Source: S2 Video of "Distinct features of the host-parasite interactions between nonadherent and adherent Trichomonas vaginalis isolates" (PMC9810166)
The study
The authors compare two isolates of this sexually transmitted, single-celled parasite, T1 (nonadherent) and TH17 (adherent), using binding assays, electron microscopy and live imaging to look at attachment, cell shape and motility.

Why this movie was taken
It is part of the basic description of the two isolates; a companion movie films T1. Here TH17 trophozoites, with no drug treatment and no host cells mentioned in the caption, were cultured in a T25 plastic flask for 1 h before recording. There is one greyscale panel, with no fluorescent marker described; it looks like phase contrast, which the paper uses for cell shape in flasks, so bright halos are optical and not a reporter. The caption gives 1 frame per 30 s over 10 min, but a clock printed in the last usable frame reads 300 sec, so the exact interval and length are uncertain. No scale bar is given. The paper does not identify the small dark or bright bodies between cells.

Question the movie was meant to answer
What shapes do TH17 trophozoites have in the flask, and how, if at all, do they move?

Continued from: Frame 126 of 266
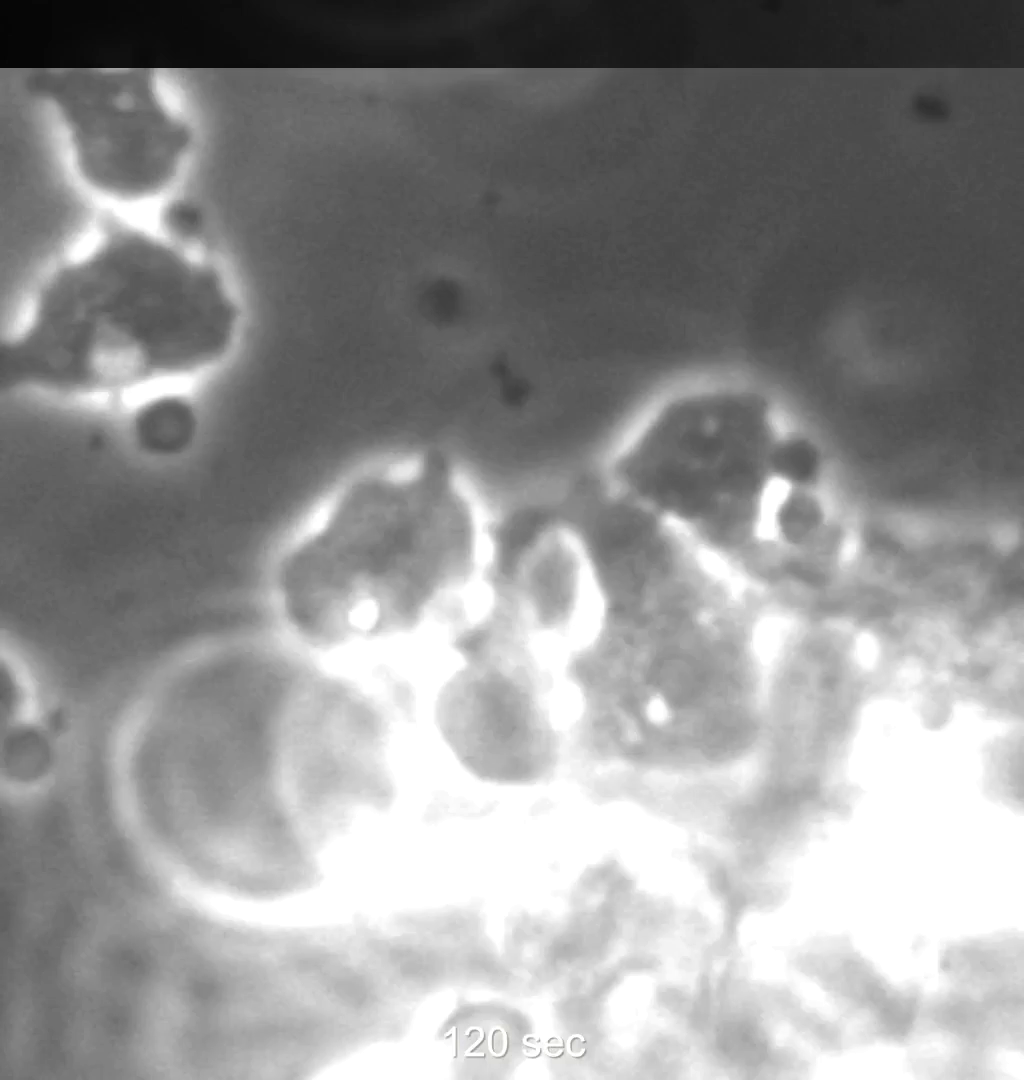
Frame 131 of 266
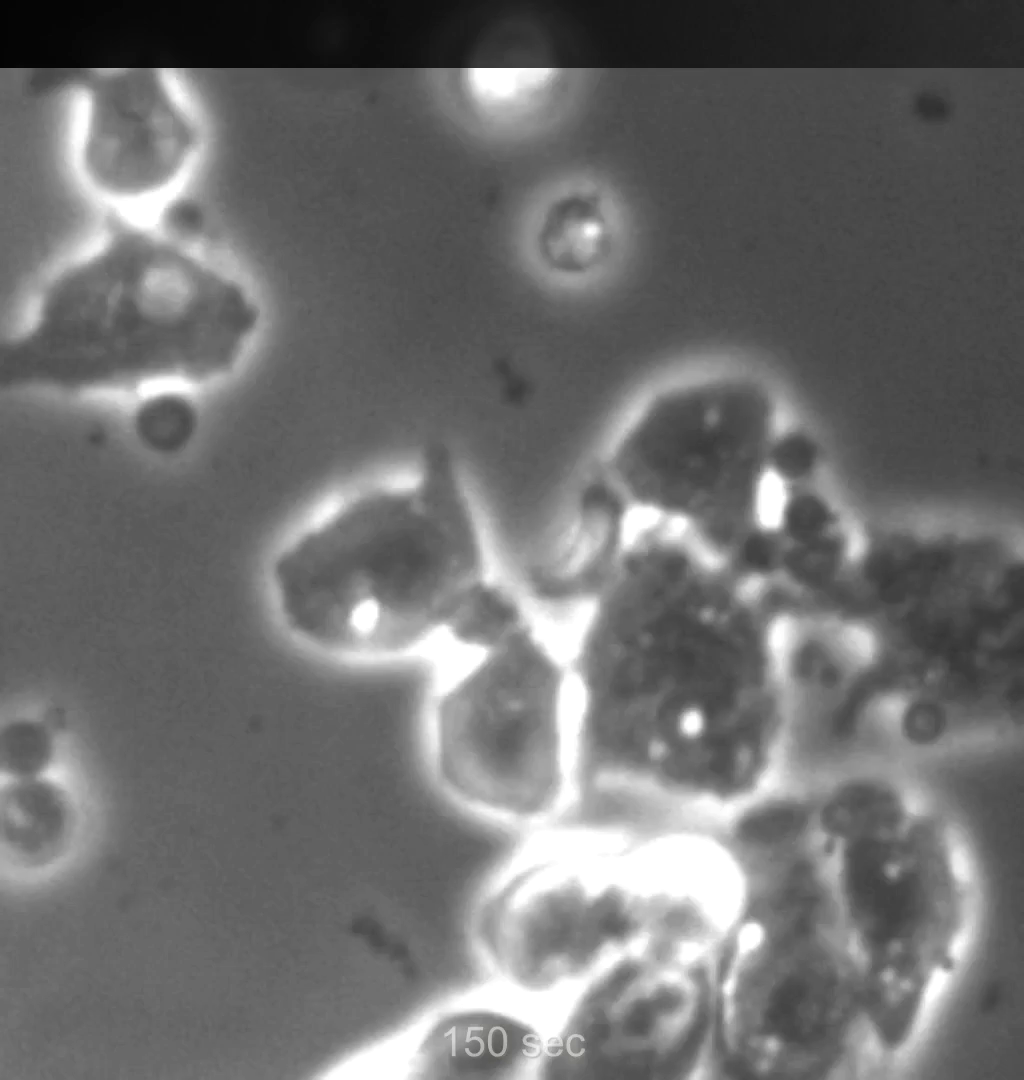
The attached trophozoites have kept their hold while the overlying clump passed: with the glare gone by 150 sec, the sheet is dark, granular and still spread, which confirms that its paleness was optical. The partner is now polygonal, with a straight border against the sheet, while a narrow dark neck links it to the former drop-shaped cell. Tension between a few adhesions would explain these straight sides and concave gaps. The former drop-shaped cell has lengthened its small corner bump into a thin spike, perhaps an actin-based protrusion or a stretched adhesion.

The oval pocket is gone, leaving an open notch, and a curled bright structure lies nearer the upper cell. If they are the same object, it was a movable protrusion or loose body, not a fixed gap.

In the distant pair, the lower cell draws out to a point and its pale inclusion crosses to the opposite side, strengthening the case for moving cytoplasm. Its neighbour rounds and gains halo, probably loosening partly. The lower cluster cells were hidden, so their spreading cannot be timed.

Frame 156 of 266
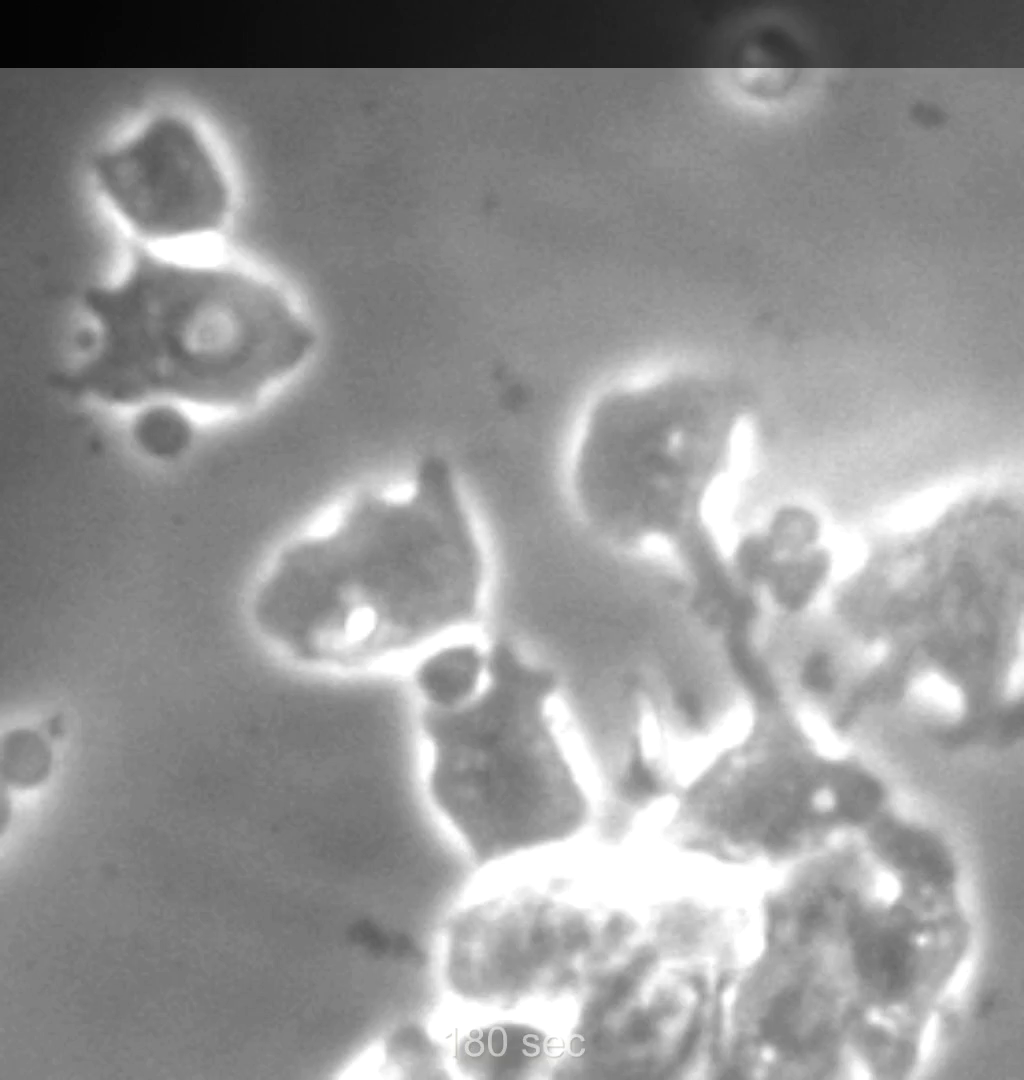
The central sheet pulls apart from its upper neighbour: its adhesions fail in sequence while its body gathers toward the lower cluster. A hollow first opens at their seam, leaving dark strands on either side; the strand on the side facing the partner then thins and breaks, until by 180 sec mainly one long tether links the cells, on the side of the small-sphere clump. The sheet, traceable by its bright inclusion, ends as a compact, tapered body, and the upper cell becomes rounder. Retraction against residual adhesions would explain this. The tether could be a retraction fibre or a stretched contact; cytoplasmic continuity is not shown.

The partner keeps its spread form, though its gap from the sheet widens. A round body now sits between it and the former drop-shaped cell, so the "neck" was probably this separate sphere.

In the distant pair, the lower cell starts to travel: it advances about a third of its width while its trailing point withdraws into a notched end. Its pale inclusion disappears and returns more than once, so it changes focus or position often. Its neighbour flattens again, so its loosening was temporary. The final overall paleness is probably optical.

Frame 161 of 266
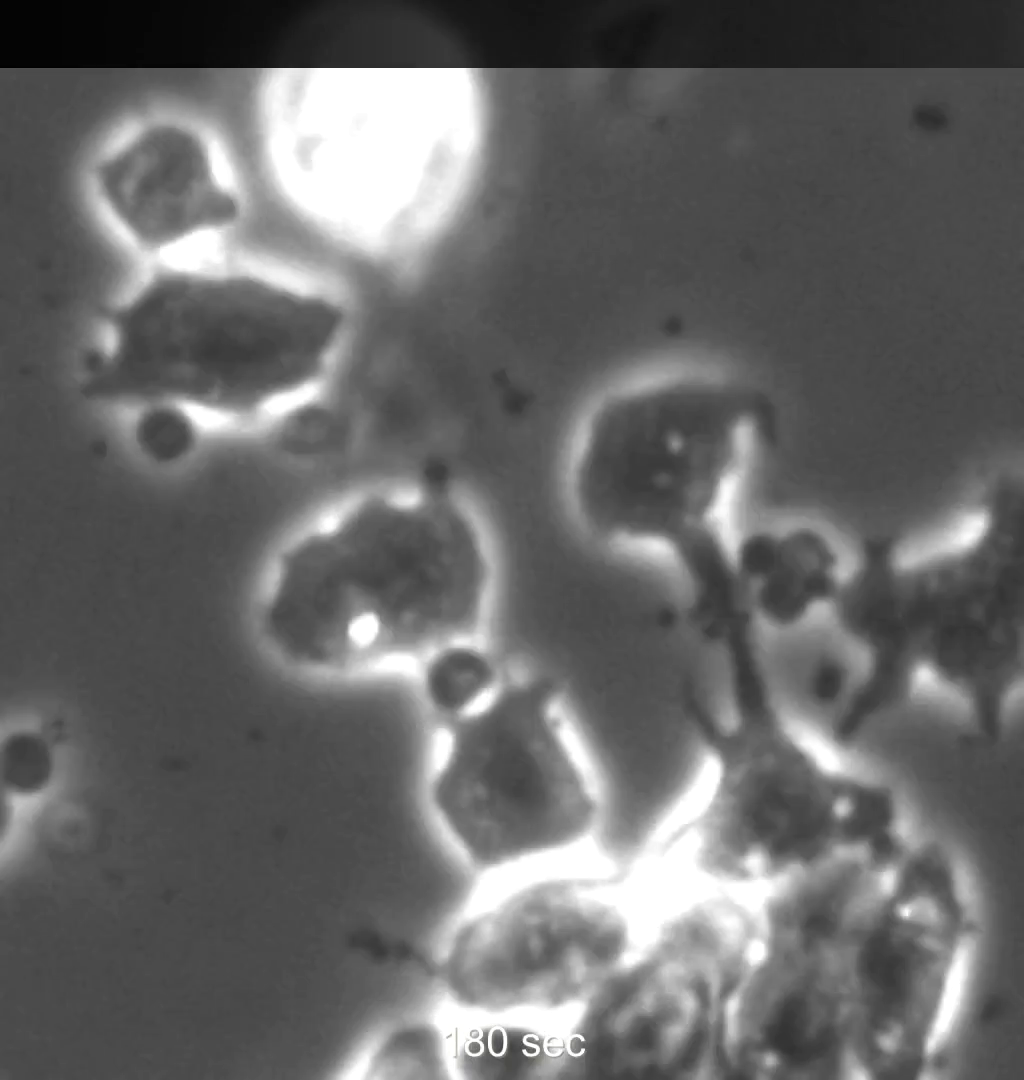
The tether between the upper cell and the former sheet holds, so the separation has stalled on residual adhesion. As the haze clears, it appears as a thick dark strand widening into the upper cell, with a short prong beside its base on the sheet's side. The upper cell also shows a thin hooked arm around its bright concavity. Both could be retraction remnants or new protrusions. The large neighbour toward the cluster's outer side is now dark with several tapering projections and concave edges, as if stretched between anchors.

The former drop-shaped cell loses its corner spike and rounds there, leaving a small dark body just outside, so the "spike" was probably a process held to, or overlapping, that particle.

In the distant pair, the lower cell fills its notched end and becomes angular. Its pale inclusion vanishes as a faint ring-like body appears just outside; it may have been an overlying sphere, which weakens my evidence for a vacuole and moving cytoplasm. A large, bright unattached body arrives nearby.

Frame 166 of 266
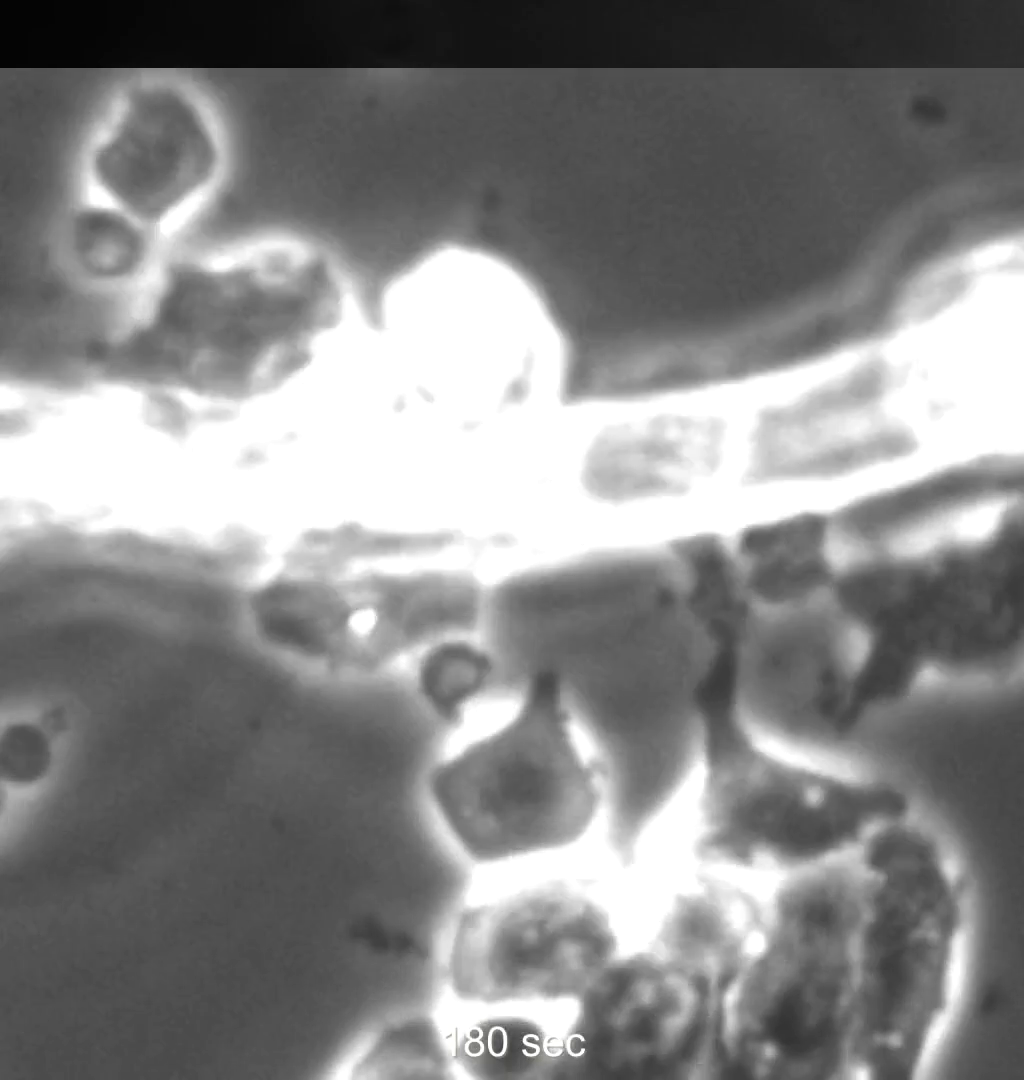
The attached trophozoites keep reshaping and hold their places while a long, intensely bright strand covers the upper cells. Its pale, segment-like compartments could mean a fibre or a string of aggregated material; it is unidentified, and probably lies above the focal plane.

Below it, the partner draws its blunt upper end into a narrow dark stalk with concave sides, either a retraction under tension or a new protrusion. The former sheet still holds the visible part of its tether, loses the side prong and tapers into an arm toward the cluster's outer edge, so the prong was short-lived. The large outer neighbour withdraws one projection but keeps another, consistent with its anchors being released one at a time. A lower cluster cell now has a clear margin beside its granular cytoplasm, perhaps an organelle-poor lamella.

In the distant pair, the upper cell loses its side knob and becomes diamond-shaped beside a newly arrived round body. The clock still reads 180 sec; hidden contacts cannot be judged.

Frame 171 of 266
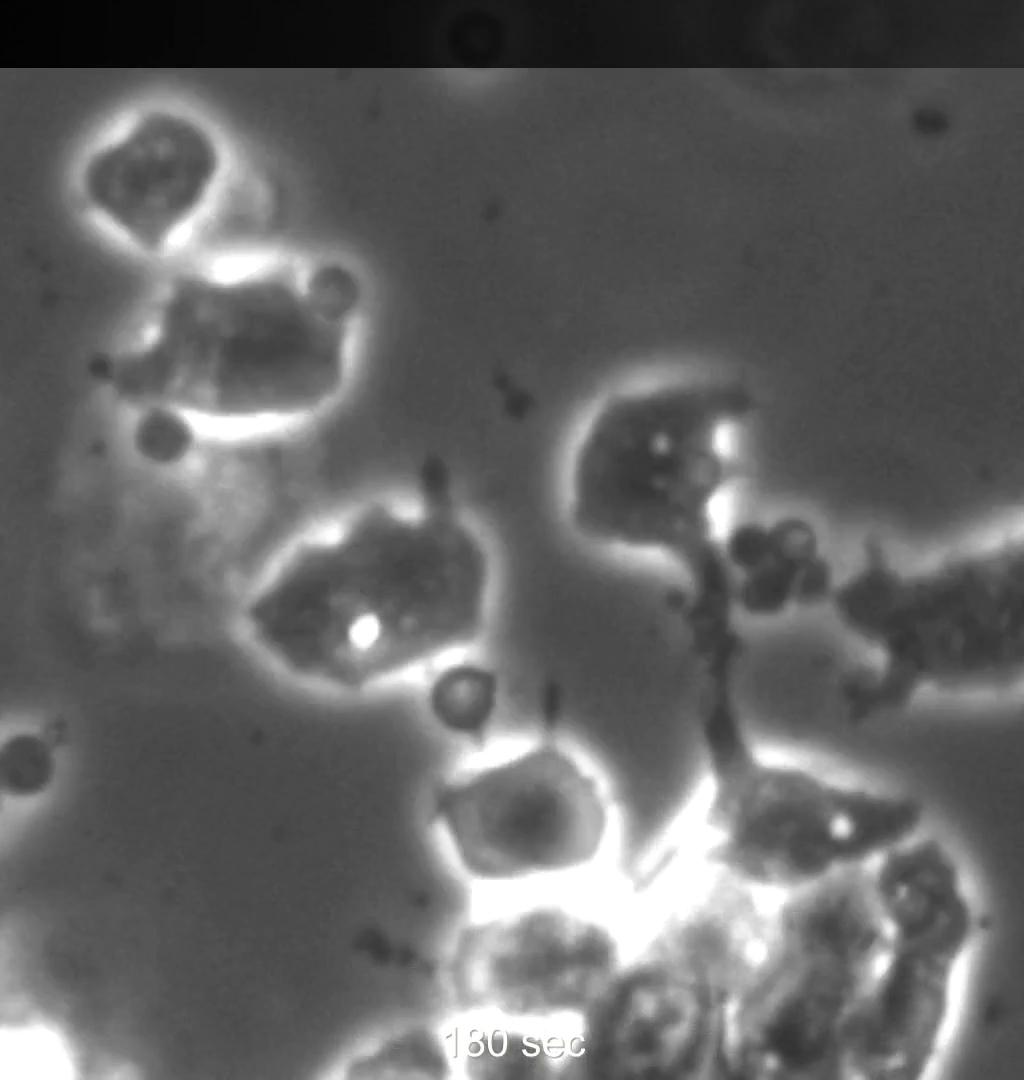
The attached trophozoites have held on beneath the passing strand, and residual adhesion still links the two separated cells. With the strand gone, the upper cell is flat and dark, its concave side facing the outer neighbour, and its narrow tether remains continuous with the former sheet, whose arm now ends in a sharper taper.

The partner has pulled its stalk back into a blunter body, leaving a small dark rod near where the tip was. This favours retraction from an adhesion or attached particle over a growing protrusion, though the rod could be a leftover process. The outer neighbour also shortens its lower projection, probably another local release.

The former drop-shaped cell is broad and angular, with the bright particle inside its outline. The particle has kept the same place on the plastic since the start, while the cell has moved past it, so the cell has probably spread over or around a stuck object; uptake is not shown.

Small spheres beside the tether now resolve as a clump. In the distant pair, the upper cell keeps its diamond shape, but the round body beside it has gone.

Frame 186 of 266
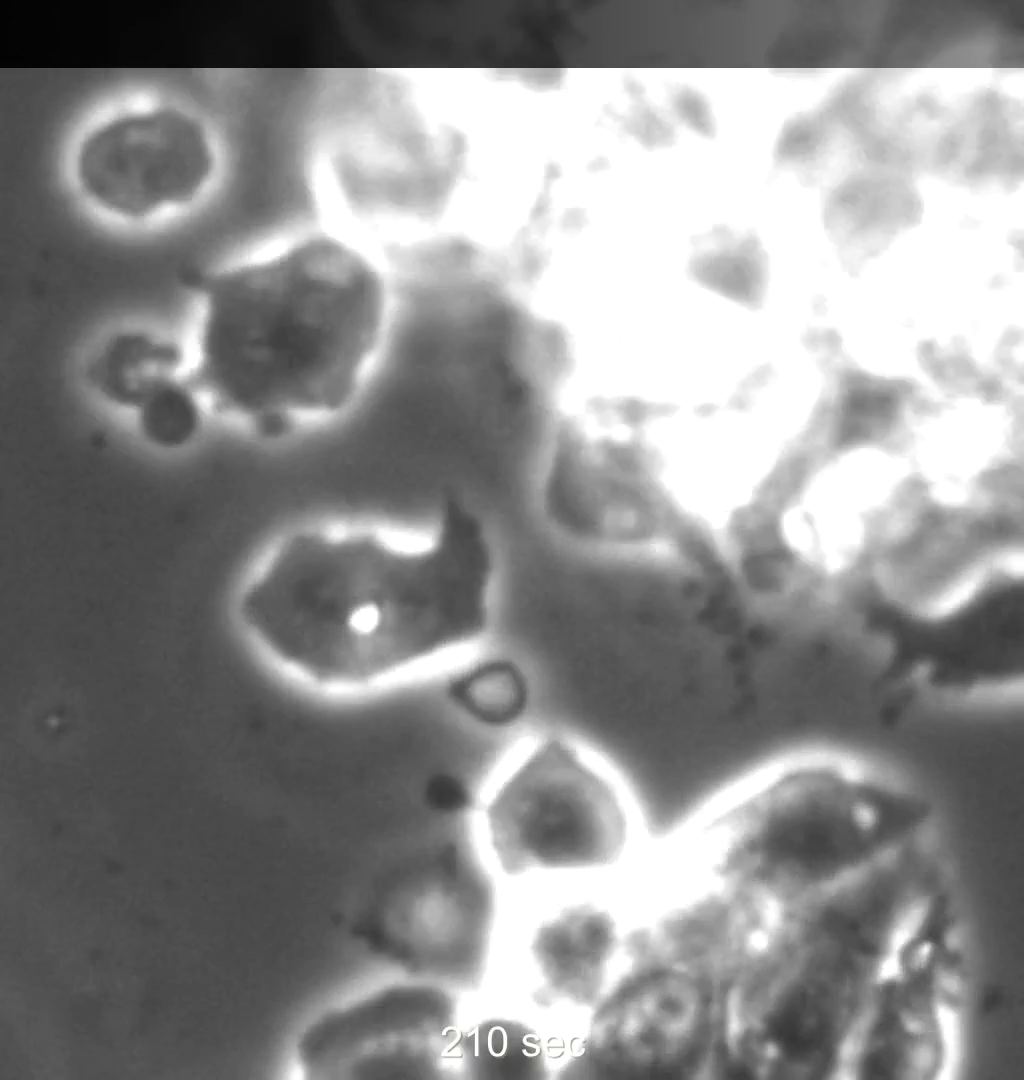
The last link between the separated trophozoites has broken. The tether detaches from the former sheet early in the interval, leaving that cell with a smooth, domed edge, while the stranded part stays near the upper cell and breaks into dark granules. This is how a stretched retraction fibre would fail, its remnants probably still stuck to the plastic.

The former drop-shaped cell hollows beside its dark process, leaving a curved, horn-like arm that then shortens and broadens, probably because its edge retracts unevenly around a held corner. The bright particle lies within the outline but keeps its own place on the plastic as the margin shifts, so it is not being carried by the cell. The partner sends out a side point, then withdraws it, leaving a dark body near where the tip was.

In the distant pair, the lower cell loses its side knob, which now lies apart as a granular body, either shed or always separate; its neighbour rounds up.

By 210 sec a huge, out-of-focus aggregate covers the upper cell, so its shape cannot be judged.

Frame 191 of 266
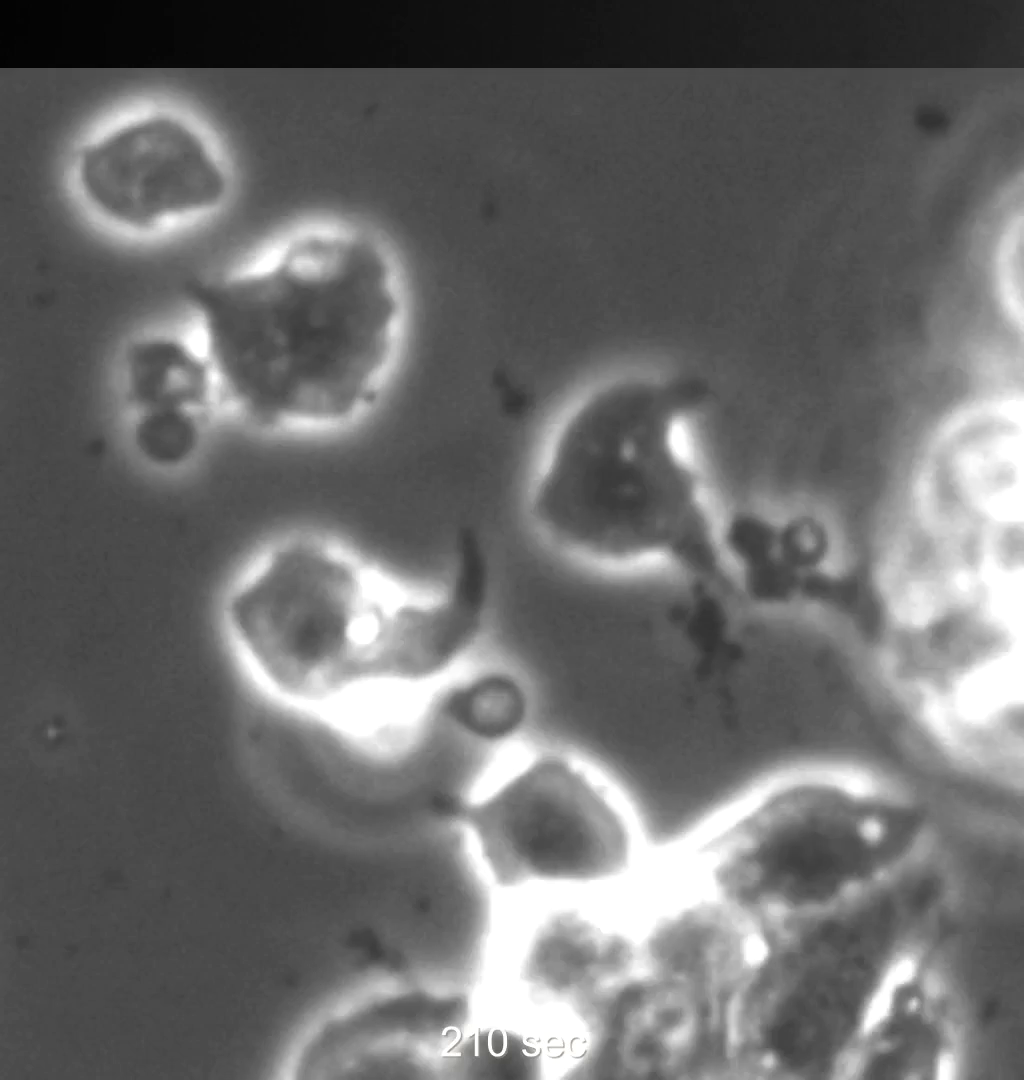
The former drop-shaped trophozoite is contracting unevenly around a held end. Its main body gathers into a rounder mass, its middle narrows into a pale bridge, and the dark horn beyond becomes a longer, thinner curved arm. Tension against an adhesion at the arm's base or tip would explain this, though active extension of the arm is possible. The bright particle still moves only with the shared drift and now sits at the narrowed margin, so the cell is reshaping around an object fixed to the plastic.

With the aggregate now lying farther out, the upper cluster cell proves still attached and flat. It is fan-shaped, with a nearly straight side and a pointed corner beside the granular tether remnants, which remain in place. The outer neighbour is now largely obscured.

In the distant pair, the lower cell broadens and the upper one develops blunt points, so its rounding was again temporary. The clock still reads 210 sec.

